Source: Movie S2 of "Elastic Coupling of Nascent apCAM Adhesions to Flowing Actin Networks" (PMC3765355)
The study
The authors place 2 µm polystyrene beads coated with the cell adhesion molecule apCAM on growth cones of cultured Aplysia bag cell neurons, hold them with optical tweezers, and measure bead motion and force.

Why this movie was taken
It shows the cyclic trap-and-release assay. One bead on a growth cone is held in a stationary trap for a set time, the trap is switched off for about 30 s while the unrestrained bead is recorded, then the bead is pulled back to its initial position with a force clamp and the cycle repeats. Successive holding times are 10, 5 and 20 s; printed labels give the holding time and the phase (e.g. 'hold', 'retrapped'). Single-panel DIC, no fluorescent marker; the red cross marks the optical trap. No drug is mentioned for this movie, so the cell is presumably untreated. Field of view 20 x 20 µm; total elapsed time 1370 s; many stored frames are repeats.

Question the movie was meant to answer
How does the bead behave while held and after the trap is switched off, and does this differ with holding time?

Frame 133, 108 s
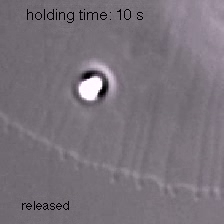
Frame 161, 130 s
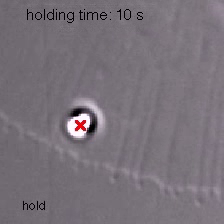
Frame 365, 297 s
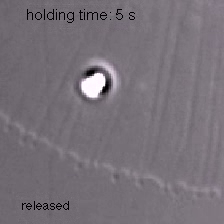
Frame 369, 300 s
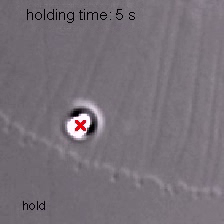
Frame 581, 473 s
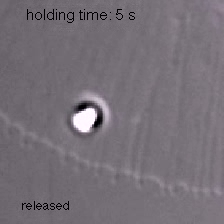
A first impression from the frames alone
Grip lifetimes look history-dependent: they build up over cycles, then drop after a durable grip ruptures. Approximate lifetimes in order, from the notes, are: a few s, 8-10, 62, <2, 17, 8, 2-3, four short or failed at once up to 617 s, 10-15, 10-12, 32, 3-5, ~1, 5-8, 22-24, 62, 35 s (the run of short contacts may be three or four, depending on how 617 s is counted). The strongest early grip (lost by 252 s) is followed by almost none (298 s). The 17 s grip is followed by a decline, and the 32 s grip (lost 864-868 s) by two weak ones at an unchanged 20 s hold. From 981 s lifetimes then climb ~1, 5-8, 22-24, 62 s with the same nominal hold. The notes attribute this spread mainly to chance. An alternative inference is a slow variable: rupture may strip apCAM or linker proteins from the contact, which then recover over several cycles, or repeated loading may condition the contact. The last pair (62 then 35 s) is a counterexample to depletion, and holding time changed in a fixed order, so this is a hypothesis from one bead.

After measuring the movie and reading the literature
Grip lifetimes vary, but memory is not shown
How long a growth cone keeps hold of one bead against a retrapping laser varies from about 0 to 64 seconds over 19 cycles, but the order of short and long grips is not reliably different from chance; in this one bead, the five smoothest free glides were followed by grips of 20 seconds or more, against one of the other fourteen.

A bead carrying apCAM is gripped by a growth cone, carried inward, then recaptured and pulled back by the trap. The first reader noticed that the time the cell resists this pull differs greatly between cycles, and proposed that grips build up and collapse after a strong one breaks. The test that would settle this, many beads at one holding time and known force, cannot be run here: there is one bead, and no other movie opened repeats the assay.

The spread is real. I tracked bead and trap through 19 cycles. The bead resisted for 0 to 64 s, in nearly the order the reader gave. The history claim is not supported. After the three grips longer than 30 s the next lasted 0, 7 and 37 s, averaging 14.7 s against 15.9 s for shuffled sequences. One grip of 24 s was followed by one of 64 s. Lag-1 correlation is about 0.2 and not significant, and rising runs are as long as chance gives. Against me, two post hoc cuts, the last nine cycles and block-centred raw times, give p of 0.02-0.04, and 19 cycles would miss moderate memory often (power about 0.6). Memory is not shown; it is not disproved.

The times are also not lifetimes at one load. In 5 of the 9 longer retraps the bead-trap distance steps cleanly from about 1.0 to 0.75 µm after 10-12 s, and in both 64 s grips it returns to 1.0 µm at 27 s. I infer changes by controller or operator; laser power is not shown.

What goes with grip time is the same cycle's free glide. The five glides with no step above 0.26 µm were followed by grips of 20-64 s; of the 11 with a step of 0.35 µm or more, 8 were followed by 0-2 s and the others by 7, 12 and 24 s. Overall rho is -0.80, and -0.83 in the 20 s block. It fails in the 5 s block (rho -0.18), and in the 20 s block glide duration is also a predictor and second-half scatter is not. I infer that bond strength is set anew in each cycle; this is post hoc and untested elsewhere.

The paper reports no correlation between successive jump events, no effect of restraint time on jump frequency (Figures 2 and S1), and suspects that pull-back breaks what has formed. Movie S5, a fixed trap, shows no carry-over of intervals, although large surface drops preceded short intervals. Bonds that remember loading are known for integrins, within one surviving bond.

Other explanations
1. Depletion: rupture strips apCAM or linker, which recovers over cycles. For: 64 s then 0 s, and 34 s then 7 s. Against: 24 s then 64 s, and 64 s then 37 s; mean after long grips equals the shuffle mean. Labels on the contact not available. About 5%.

2. Slow conditioning or reinforcement over repeated loads. For: 20 s block lag-1 0.33 (p 0.018), rise 0, 10, 24, 64 s. Against: no overall trend; p depends on the measure; intervals do not carry over in Movie S5; the paper found no correlation between successive jumps. About 15%.

3. Holding time: longer holds give firmer grips. For: 5 s dwells lower than 20 s, p 0.03. Against: blocks came in fixed order; the paper's jump frequency is unchanged at 5, 10 and 20 s, though that is a different readout. About 12% as main cause.

4. Controller or operator timing only. For: clean offset steps at 9.8-12.2 s in 5 retraps and at 26.9 s in both 64 s grips, whose dwells are identical. Against: glide jerkiness goes with dwell before any retrap load, and most 0-2 s grips end before a step could occur. About 5% as sole cause; probably contributes.

5. Tracking or display artefact. Against: returns, one offset step and blurred return frames are visible. Under 2%. Tracking near the printed label at the end of cycle 18 is unreliable (large fit error).

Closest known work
Nearest opened: PMC3765355 (source). Same assay; reports no correlation between successive jump events and suspects that pull-back erases structure. What is left as new is only the dwell series itself and its post hoc relation to the glide, in one bead.

PMC5081513 (opened by search words): model of cyclic mechanical reinforcement; prior loading-unloading prolongs integrin bond lifetime at the same clamp force. Same: lifetime depends on force history. Differs: history within one surviving bond, integrins; here each grip is broken between cycles.

PMC3556026 (search abstract only): forces during maturation of adhesions on fibronectin or RGD beads with multiple optical tweezers. Differs: integrin ligands and maturation, not repeated rupture.

PMC10724447 (search abstract only): cyclic integrin attachment shows hysteresis in actin kinetics. Differs: whole-cell, integrin.

Choquet et al. is discussed in the source paper; not opened. A paper on memory in repeated receptor-ligand contacts, recalled from memory, was not found by two searches.

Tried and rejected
A first pass at one frame per 3.26 s, assuming blocks of four repeats, gave a lag-1 p of 0.009; the repeat assumption was wrong, and full-rate tracking removed the result. Also tested: drop after long grips at several thresholds, rising runs, trend with cycle number, leave-one-out (one-sided p from 0.01 to 0.62 depending on the cycle left out). Mean glide speed (rho -0.34, p 0.16) does not predict dwell over 19 cycles. Displacement during the hold does (rho 0.58, p 0.009) but not in the 20 s block alone (rho 0.25, p 0.52), and it reverses in the 5 s block (rho -0.78, p 0.04), so it mostly separates blocks. Minimum glide step does not predict dwell. Check that the offset measure can show a held clamp: in Movie S3, labelled 70 pN in the frames viewed from 201 to 601, the offset stays near 0.5 µm from about 50 to 117 s with small saw-teeth, after a dip to 0.1-0.25 µm at about 45-49 s (scale approximate).

A slip in my first draft is corrected: it left out cycle 5, a smooth glide followed by a 20 s grip, and so stated 34-64 s for smooth glides.

